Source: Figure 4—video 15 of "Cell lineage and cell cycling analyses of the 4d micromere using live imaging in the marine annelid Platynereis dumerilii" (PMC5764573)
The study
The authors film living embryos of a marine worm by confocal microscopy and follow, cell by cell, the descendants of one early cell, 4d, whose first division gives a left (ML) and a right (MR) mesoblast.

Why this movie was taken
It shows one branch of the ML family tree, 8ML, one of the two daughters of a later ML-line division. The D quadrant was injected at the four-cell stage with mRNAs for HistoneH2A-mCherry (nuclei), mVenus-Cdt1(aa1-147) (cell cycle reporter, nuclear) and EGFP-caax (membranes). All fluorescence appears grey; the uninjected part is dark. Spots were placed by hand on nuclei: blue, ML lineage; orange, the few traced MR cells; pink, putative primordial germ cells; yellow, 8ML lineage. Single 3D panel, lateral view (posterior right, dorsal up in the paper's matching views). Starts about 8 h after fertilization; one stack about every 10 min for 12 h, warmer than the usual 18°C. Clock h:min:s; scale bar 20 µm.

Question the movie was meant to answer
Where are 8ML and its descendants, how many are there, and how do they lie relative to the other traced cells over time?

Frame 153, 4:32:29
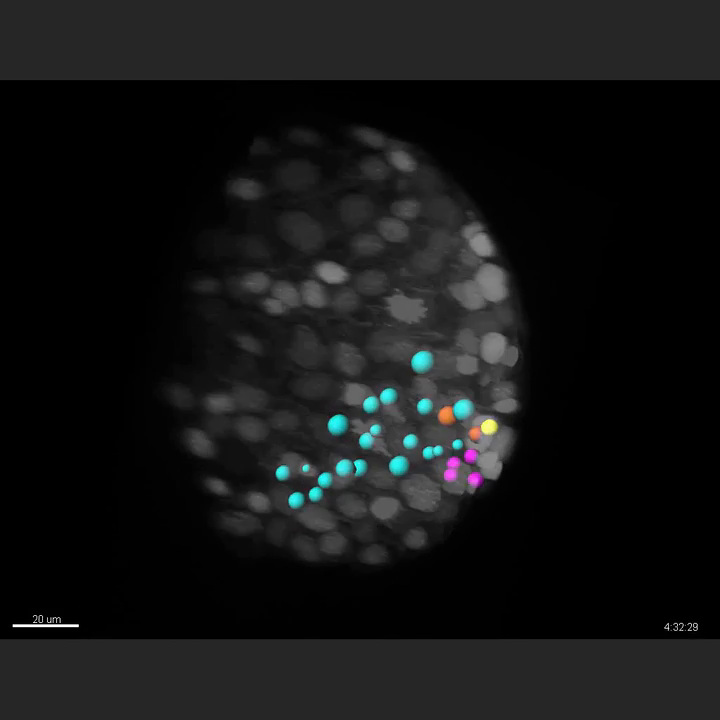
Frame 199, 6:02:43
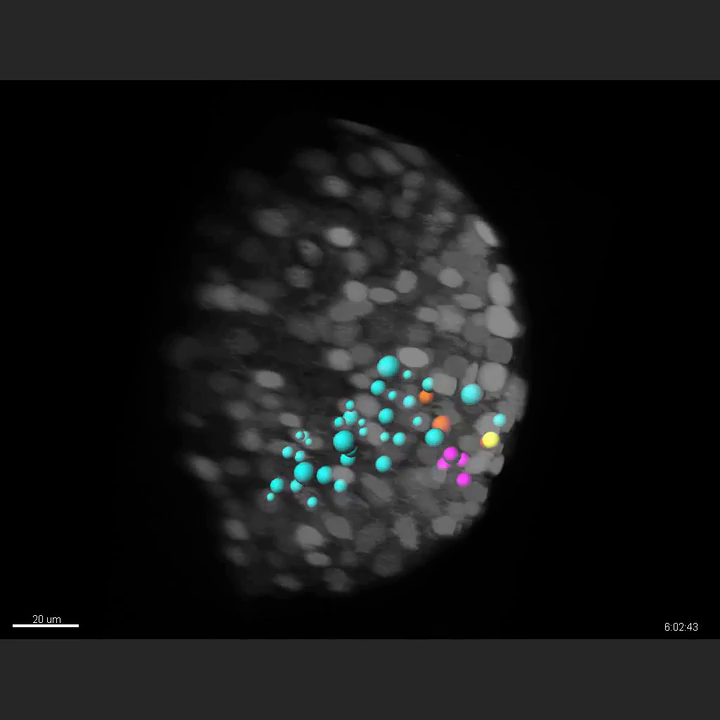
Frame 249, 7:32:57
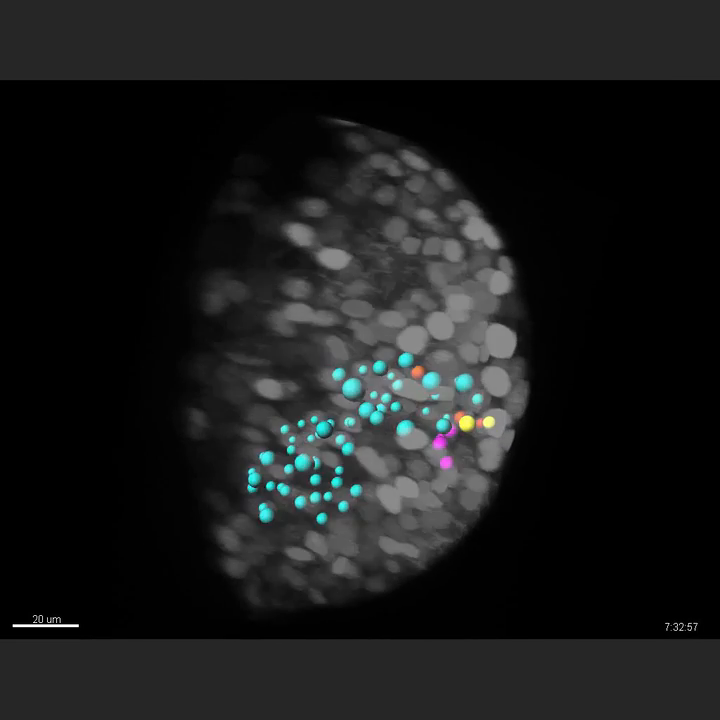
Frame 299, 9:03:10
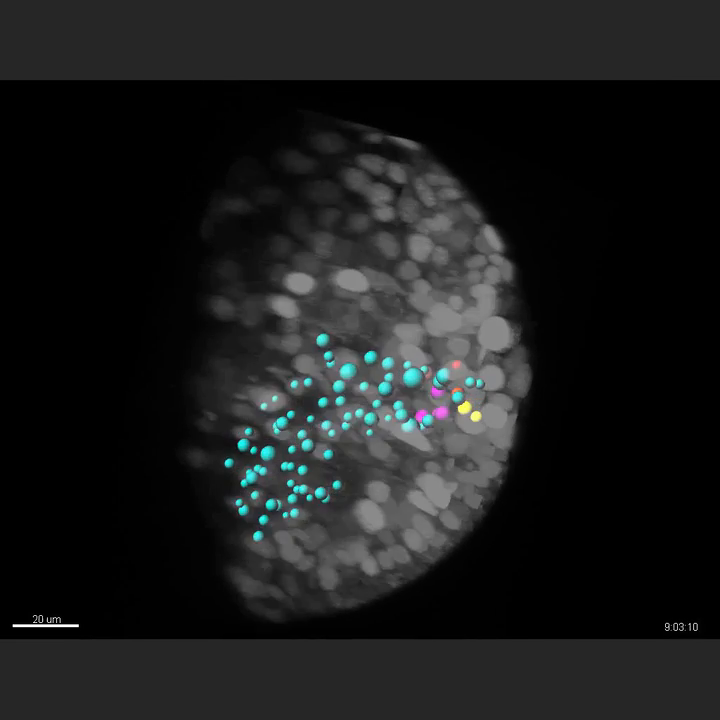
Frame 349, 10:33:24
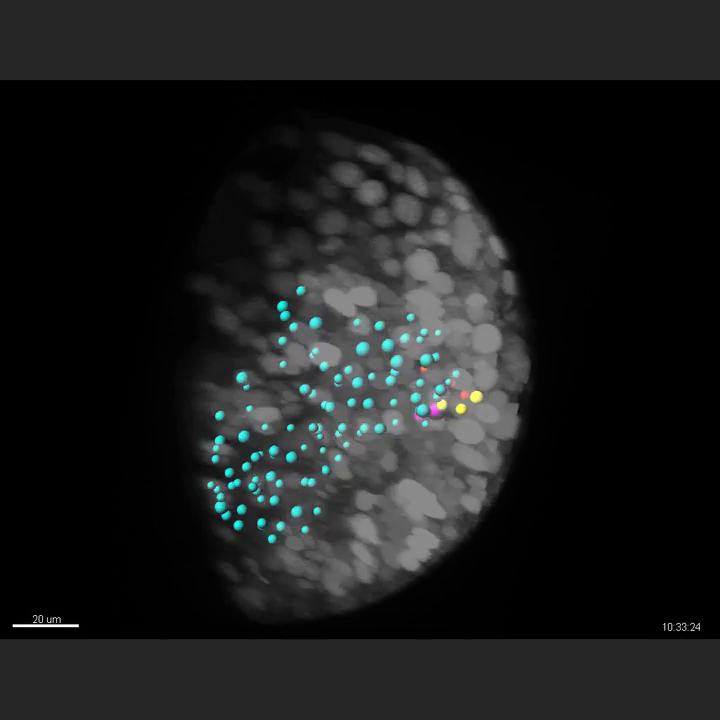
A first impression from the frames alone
Probable sister cells adopt about sixfold different proliferation as soon as they separate. Seen: 8ML is marked at 3:13 and is still one cell until about 6:42, then two, three by 9:21, four by 11:31 and five by 11:42. From the earlier companion-movie comparison, 8ml appears at the same moment and gives about thirty cells. ML had been dividing about every half hour early on, so the cycle lengthens abruptly at this last division. Inference: slow cycling is set at the division separating 8ML from 8ml, by inheritance or by position beside the germ cells. A posterior reserve is plausible, but its fate is not reached.

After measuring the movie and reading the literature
Worm growth-zone founder divides slowly from birth
In one traced marine worm embryo, a small cell that founds the later growth zone waits about three and a half hours before dividing, while its larger sister divides within about 50 minutes and makes some thirty cells; the source paper already reports and plots this.

Three limits first. I measured one sister pair in one embryo. No other opened movie could serve as an independent repeat. Nothing here tests why the cells differ.

The worm's left mesoblast line buds off founder cells one after another. The last such division gives 8ml, founder of the third larval segment's mesoderm, and 8ML, left at the posterior end. The first reader noted that 8ML divides far less than 8ml from their separation, and that is correct. In the main movie 8ML is marked at frame 109 (about 3:13) and stays single until about 6:40. The posterior view of the same embryo gives two cells at 6:43, three at 9:21, four at 11:31 and five at 11:42. 8ml appears in the same stack, has divided by about 4:00, and ends with roughly 25-31 spots. The first cycles are about 209 and 47 min, a 4.5-fold difference. Sixfold describes clone size; in rounds of division the difference is about twofold.

Sisterhood is supported by membrane images and lineage trees. Tracing error is unlikely: 6 of 6 published 8ML/8MR trees and 5 of 5 reporter traces show the long first cycle. I could not re-trace the raw stacks. Embryo-wide slowing fails, because 8ml keeps dividing meanwhile.

Some evidence narrows the claim. Several branches inside 8ml also stay undivided for five to six hours, so slowness is not exclusive to 8ML. Earlier intervals already lengthen, 30, 30, 40 and 50 min, before the jump. The text says five cells per side, yet one of six trees, Sample B 8ML, ends with four.

The paper reports the finding: it calls 8ML/R slow cycling with short G1 and long G2, plots the reporter against 8ml, and names 8ML/R as origin of the mesodermal posterior growth zone. Inheritance, small volume or contact with germ cells as cause is untested here and I found no test in the paper. The nearest separate paper opened, PMC3348064, shows this zone dividing while germ cells do not, without single-cell timing.

One detail is less explicit in print. The medial 8ML daughter appears to stay undivided to the end. The topology recurs in 6 of 6 trees, but the position comes from one side of one embryo, and one distance measure at frame 315 points the other way. It is a lead only. Fig 4 fig supp 1 was not opened. The main observation is real and already published.

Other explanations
1. Missed divisions or manual tracing error: for, hand-placed spots and crowded late nuclei. Against, the same early topology in 6 of 6 trees and one long Cdt1 cycle. I could not re-trace the raw 3D stacks. About 4%.
2. Not sisters: against, Fig 6S membranes and the trees. Under 2%.
3. Embryo-wide slowing or phototoxicity: against, 8ml goes from one to at least seven spots in the same stacks during the single 8ML cycle. Under 3%.
4. Slowness not specific to 8ML: partly true. In the Fig 5A tree several 8ml branches run undivided for about 5-6 h (my scaling of about 10 px per time point). 8ML is slow from its first cycle; 8ml is a mixture.
5. Small volume sets the long cycle: untested, compatible; 8ML is small.
6. Germ-cell niche: contact is shown in Fig 5B''; causation untested.

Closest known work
PMC5764573 (opened): the source paper. Same sisters, counts and slow cycle, plus phase analysis. What is left is only the explicit ratio, the clone-size versus division-round correction, and a tentative medial position for the undivided daughter.
PMC3348064 (opened, passages): Rebscher 2012, nearest separate paper opened. EdU shows the mesodermal posterior growth zone forming and dividing from 14-24 hpf while germ cells stay unlabelled. Same structure; no single-cell lineage or cycle lengths.
PMC3724503 (search listing only): Crepidula 4d fate map, another animal.
PMC10949086 (search listing only): fast and slow sister lineages after unequal division in nematodes.
Leech teloblast cycle work (Bissen and Weisblat 1989) is known here only as cited in the source paper.

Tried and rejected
Lateral-view blob counts as final counts: rejected, since overlap and orange spots give false values. Exact tip counting of the 8ml tree: dropped at printed resolution. Raw Sample A and B movies: 8ML cannot be identified in projection without spots. Spot size as nuclear size: not used, since spots are hand placed. Searches listed no paper on a medial undivided 8ML daughter; this is a limited title and abstract search.

